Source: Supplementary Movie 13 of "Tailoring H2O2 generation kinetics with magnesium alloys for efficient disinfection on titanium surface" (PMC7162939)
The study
The authors join titanium to magnesium or a magnesium alloy (with 3 wt% Zn or Ca), a pairing designed to generate hydrogen peroxide at the titanium surface against bacteria. They use E. coli and transgenic zebrafish embryos to assess antibacterial action and toxicity.

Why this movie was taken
It belongs to a set of four (Movies 11 to 14) showing the heart of a control embryo and of embryos treated with each of three Ti-Mg systems. Going by the listed order, this one is the titanium plus pure magnesium (Ti-Mg) embryo; the file itself carries no label. The methods describe treating embryos at 6 hours post-fertilization (hpf) for 2 h; this embryo is filmed live at 72 hpf. It is Tg(cmlc2:EGFP), in which cardiac tissue expresses green fluorescent protein. Single panel, green fluorescence on a dark background. Frame interval, scale and orientation are not given; no clock or scale bar is seen in the frames supplied.

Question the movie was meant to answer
How does the heart look and beat in an embryo exposed to this system?

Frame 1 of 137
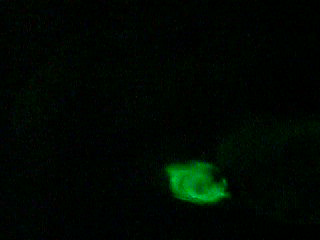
This is the heart of a three-day-old zebrafish embryo, seen through its own muscle: the cmlc2 promoter is active in cardiomyocytes, so EGFP marks the myocardial wall while blood and endocardium stay dark. By this age the heart tube has normally looped into a thin-walled atrium and a thicker ventricle. In other work, pacemaker cells at the venous inflow start each beat, the impulse crosses the atrium, pauses at the atrioventricular canal, then sweeps the ventricle toward the outflow tract, typically two to three times per second.

The 2 h exposure at 6 hpf fell during gastrulation, before any heart existed. The movie therefore probes mainly whether peroxide, magnesium ions or raised pH from the Ti-Mg pair left lasting damage to heart formation or rhythm.

Here the embryo has built a compact, strongly EGFP-positive heart, so cardiomyocytes have differentiated and assembled into chamber wall. The wall is brightest along one curved margin, probably where myocardium is viewed edge-on, and encloses a dimmer interior that is likely blood-filled lumen. A notch at one end may mark a boundary between chambers or an inflow or outflow region, but the chambers overlap too much to assign. One frame cannot show the phase of the beat or whether the heart is pumping.

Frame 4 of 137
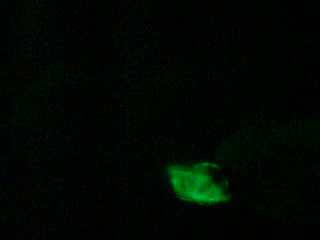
The heart is beating: its myocardium deforms within three frames while the lower margin and both ends stay almost in place, so this is wall motion rather than drift of the embryo. A thin, curved EGFP-positive wall emerges beside the notch and the dark space beneath it widens. This is probably the thin-walled atrium filling with unlabelled blood, which stretches its cardiomyocytes into a sheet seen edge-on.

Meanwhile, the brighter, bulkier myocardium, probably ventricle, briefly shows a bright band between two dim areas, then looks more even as its dim interior fades. That would fit ventricular contraction closing its lumen while the atrium refills, although overlap or a change of focus could also blur the cavity.

The notch in my first note now looks more like part of a chamber's lumen than a simple boundary. The embryo therefore has contractile heart muscle after the early exposure, but this fraction of a cycle says nothing about rate or rhythm.

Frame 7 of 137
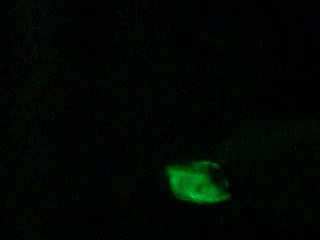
The heart has moved into a slower part of its cycle: the thin chamber wall that sprang out earlier now stays distended and bulges only slightly further. Its EGFP-positive arc rises a little, mostly early in the interval, and a faint sheet of myocardium shows more clearly beneath it. With the small fleck of wall persisting across the dark space, the arc outlines one rounded cavity. This supports a filling, thin-walled chamber, probably the atrium, whose wall is stretched as blood enters and slows as it nears full volume.

The bulkier myocardium keeps its outline, but a small dim spot becomes distinct near the centre of the heart. It lies close to the opening seen beside the bright band in frame 2, and the dim cavity on the far side of that band, the likelier ventricular lumen, is still faint. The spot therefore more probably belongs to the atrioventricular canal or the atrium than to a reopening ventricle, and may be the canal starting to open or tilt into view. Any ventricular relaxation is slight at this point, and the next atrial contraction has not yet been seen.

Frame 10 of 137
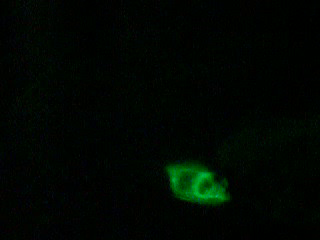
The thin-walled chamber now contracts while the bulkier chamber appears to fill, the atrial beat my last note was waiting for. Its stretched EGFP-positive arc pulls inward quickly at first, then merges into a thicker, brighter curved band around a smaller dark cavity, as expected when cardiomyocytes shorten and a stretched wall thickens. A second dim cavity on the far side of that band is faint as the arc collapses and becomes distinct afterward. This order fits atrial contraction pushing blood through the atrioventricular canal into a relaxing ventricle, although neither the blood nor the valve is visible.

The band could be contracted atrial wall or the muscular canal seen partly end-on, and wall moving through focus may exaggerate both cavities. The central dim spot grows into the band's own opening, which ties it to the atrium or canal. The band also shifts toward the atrial side as the cavity behind it opens, as it would if atrial shortening pulled the canal that way and lengthened the ventricle. One sequence suggests alternating chambers, but not yet a regular rhythm.

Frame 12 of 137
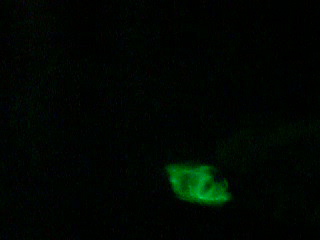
The heart appears to be passing from atrial emptying into ventricular contraction, with the atrium just beginning to refill. The bulkier chamber's domed upper wall flattens and its dim cavity becomes smaller and less distinct, as expected when ventricular cardiomyocytes shorten and push blood toward the outflow tract. Beside the notch, a short lip of EGFP-positive wall lifts outward, probably relaxing atrial myocardium starting to stretch again as blood returns.

The thick curved band loses its sharp edge, and its round opening narrows to an oblique slit. That closing, alongside the ventricle's apparent shrinkage, makes the atrioventricular canal somewhat more plausible than atrial lumen, though the band may simply be tilting or leaving focus.

The lip recalls the arc that emerged by frame 4, so a second cycle may be starting. If so, the contraction sequence is repeating in this embryo, but beat rate cannot be calculated without a frame interval, and regularity needs more cycles.

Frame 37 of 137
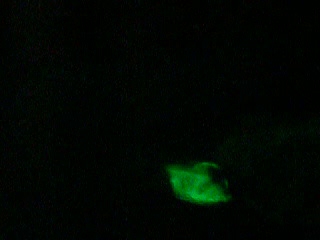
The heart keeps the same coordinated beat, with no visible loss of chamber shape or contraction. In the latest cycle the thin EGFP-positive arc, probably atrial wall, stays distended, then collapses within about two frames while the bulkier chamber's cavity opens on the far side of the thick band. As that cavity fades again, the arc springs back out. One atrial emptying is therefore followed by one apparent ventricular contraction, as expected if the impulse is conducted across the canal with a delay.

The arc collapses near frames 8, 19 and 30, and the slit stage of frame 12 returns near frames 23 and 34. That is one beat every 11 frames with none missing, which confirms the second cycle I suspected and suggests a steady rhythm. Only about seven separate images cover each beat, because many frames repeat the one before, so timing is good to a frame or two. The central spot again enlarges into the band's opening just before and during atrial collapse, as expected if it is canal or atrial lumen.

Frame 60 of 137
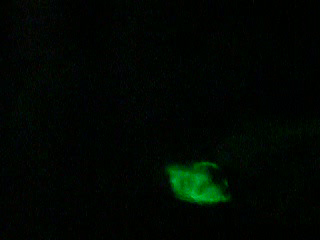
The heart is still pumping in the same alternating pattern, and its chambers have neither enlarged nor lost contraction. The latest beat shows the timing within a cycle more clearly. The thin EGFP-positive arc, probably atrial wall, is fully stretched until frame 51, starts to draw in at 52 and has collapsed by 53, whereas its return runs from a first lip at 56 to full stretch near 60. That asymmetry fits atrial cardiomyocytes shortening almost together when excited, then being stretched more slowly as blood returns.

The cavity beyond the thick band, probably ventricular lumen, is widest at frames 53 to 55 and fades as the arc re-emerges. The ventricle therefore seems to eject while the atrium refills, again one apparent ventricular contraction per atrial one.

The arc collapses near frames 41 and 52, and the slit stage with its first lip recurs near 12, 34 and 56, two 11-frame cycles apart each time. This argues against a pause or drift in rhythm. Whether the rate is normal needs the frame interval and the control embryo.

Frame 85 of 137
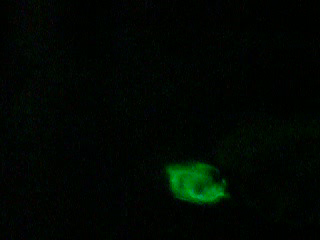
The heart is still cycling through the same alternating beat, and the current frame catches probable atrial contraction just starting. The EGFP-positive arc, fully stretched at frame 84, has drawn in and faded to a trace by 85, while the small fleck of wall across the dark space brightens and moves inward. Arc and fleck shortening together strengthens the idea that they are opposite walls of one chamber.

The round opening in the thick band widens during this collapse; one beat earlier it had already narrowed to a slit by frame 77, while the cavity beyond it, probably ventricular lumen, was still wide. That order fits an atrioventricular canal opening for inflow and narrowing before ejection, though a tilting atrial lumen could look similar.

Frames 74 and 85 show nearly the same phase, with another collapse near 63, and frame 52, where the arc was also just starting to draw in, falls three cycles before 85. All agree on a period of 11 frames. The rhythm shows no slowing, and the chambers keep their size and wall motion.

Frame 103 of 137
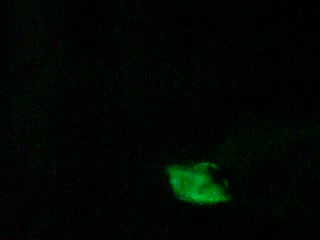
The heart keeps its alternating beat, with no skipped contraction across the single cycle followed here. The EGFP-positive arc, probably atrial wall, is still stretched at frame 95 and has collapsed by 97, one cycle after the collapse at 85; this agrees with a period of about 11 frames.

The handover between chambers is clearer. The cavity beyond the thick band, probably ventricular lumen, opens widely by frame 99, when the band's opening has become a crescent-shaped slit. By 100 a lip of the probable atrial wall is already lifting while that cavity remains visible, then the cavity fades as the arc expands through 103. The atrium therefore seems to relax as ventricular ejection begins, ready to accept venous return. The narrowing canal could help limit backflow, but with blood and valve tissue unlabelled, this movie cannot show whether any occurs.

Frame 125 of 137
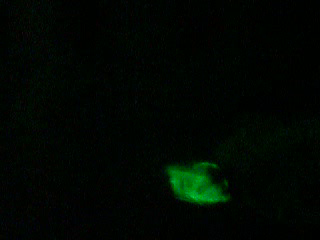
The heart is still pumping with the same alternating chamber motion and no visible weakening or arrest. The EGFP-positive arc, probably atrial wall, collapses near frame 107 and again between 117 and 119, one and two 11-frame cycles after the collapse near 96, so no beat is missing.

The outer wall of the bulkier chamber adds evidence that it is ventricle. Its upper margin stays domed over the open cavity through frame 121, then flattens by 122, before the cavity fades. This change of outline supports real ventricular shortening rather than lumen merely leaving focus. It comes roughly a quarter of a cycle after the atrial collapse, consistent with delayed conduction through the atrioventricular canal, although wall motion does not show the impulse itself.

The atrial lip springs out in the same step, and from then on the thick band slides back from the atrial side toward the ventricle while the arc expands. Besides returning blood, ventricular shortening may therefore pull the canal and help draw the atrium open, so refilling need not be purely passive.

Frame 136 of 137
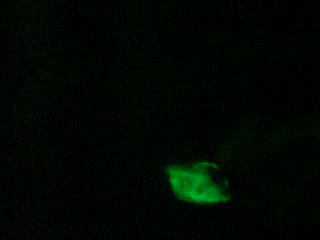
The heart completes one more full beat and ends with the ventricle apparently emptied and the atrium refilled. The EGFP-positive arc, probably atrial wall, is still stretched at frame 129 and has collapsed by 130, as the band's opening rounds up and the cavity beyond it, probably ventricular lumen, appears. By 133 the domed outer wall has flattened and the atrial lip is out, and by 136 the cavity has faded. The flattening repeats the ventricular contraction described last time, again following atrial collapse.

This collapse falls 11 frames after the previous one, as the earlier beats predict, so the rhythm is as steady at the end as at the start and has not slowed.

This embryo thus formed a heart with coordinated, sustained contraction after the early exposure, with no visible arrest. Subtle effects on rate, pumped volume or looping remain untested without timing, labelled blood and comparison with control embryos.

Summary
The heart is a two-chamber muscular pump whose EGFP-marked cardiomyocytes squeeze unlabelled blood spaces. The thinner chamber, probably the atrium, refills first, with its wall stretched into an arc by frames 4 to 7. It then contracts, and the bulkier chamber, probably the ventricle, opens (frame 10), then apparently empties as the atrium refills. The thin chamber faces a faint haze that is probably yolk, the side where the inflow is expected (venous pole posterior by 48 hpf, PMC8354640). In other work, pacemaker cells at the inflow and slow conduction at the atrioventricular canal produce this order (PMC8371477).

The arc collapses abruptly 12 times, from near frame 8 to near frame 129, each time followed by re-expansion, with no missing beat. The spacing is 11.0 frames and no interval departs from it by more than sampling allows: many frames repeat the one before, leaving about seven separate images per beat. Ventricular shortening, seen best as the flattening of its outer wall, comes about a quarter of a cycle after atrial collapse (frames 119 to 122). At frame 136 the atrium is refilled and the ventricle apparently emptied, much as at frames 37 and 103.

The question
Partly answered. This embryo, probably Ti-Mg, has a compact, strongly EGFP-positive heart with two chambers that alternate in a steady, apparently one-to-one beat. Frames 4 to 12 show the order of contraction, frames 117 to 122 show the delayed ventricular shortening, and the beat persists with no arrest or slowing. Early exposure therefore did not prevent formation of a contracting heart here.

The control embryo (Movie 11) shows the same arc, band and alternation, with a beat every 10.6 frames; the other two treated embryos beat every 10.1 (Movie 12) and 11.0 frames (Movie 14). All four movies repeat frames in a similar pattern, so their frame intervals are probably equal. If so, this heart beats about 4% slower than the control, too little to call an effect with one embryo each.

The movie cannot show whether absolute rate, output, looping or valve function is normal. Frame interval, scale and visible blood are missing, the chambers overlap, and chamber identities are inferred, so mild toxicity is not excluded.

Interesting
First, the atrial wall collapses within about one frame but takes two to three to make most of its return. Near-synchronous excitation followed by slower refilling could explain this. I am fairly confident of the asymmetry, given the coarse sampling, and less so of its cause; fast calcium imaging with tracked blood cells would test it.

Second, the opening in the thick band widens during atrial collapse and narrows to a slit around the start of ventricular shortening (frames 77 and 99). A similar ring persists through the beat in the control, which favours the atrioventricular canal. Canal muscle may help limit backflow while the valve is immature; in other work the first leaflet appears around 72 hpf, open in atrial contraction and closed in atrial filling (PMC8794269). Confidence is low to moderate, because a tilting atrial lumen could look similar. Fast light-sheet imaging with labelled endocardium and blood would distinguish them.

Third, the thick band slides toward the atrium as the atrium collapses, by about a tenth of the heart's length, then returns more slowly as the ventricle empties and the arc expands, while the far end of the ventricle hardly moves. If the band is the canal, it acts like a piston: ventricular shortening would pull the atrium open and aid venous return. The motion repeats in every beat, but the mechanical link is a guess. Selectively blocking ventricular contraction, for example by optogenetic silencing, and measuring atrial refilling would test it.

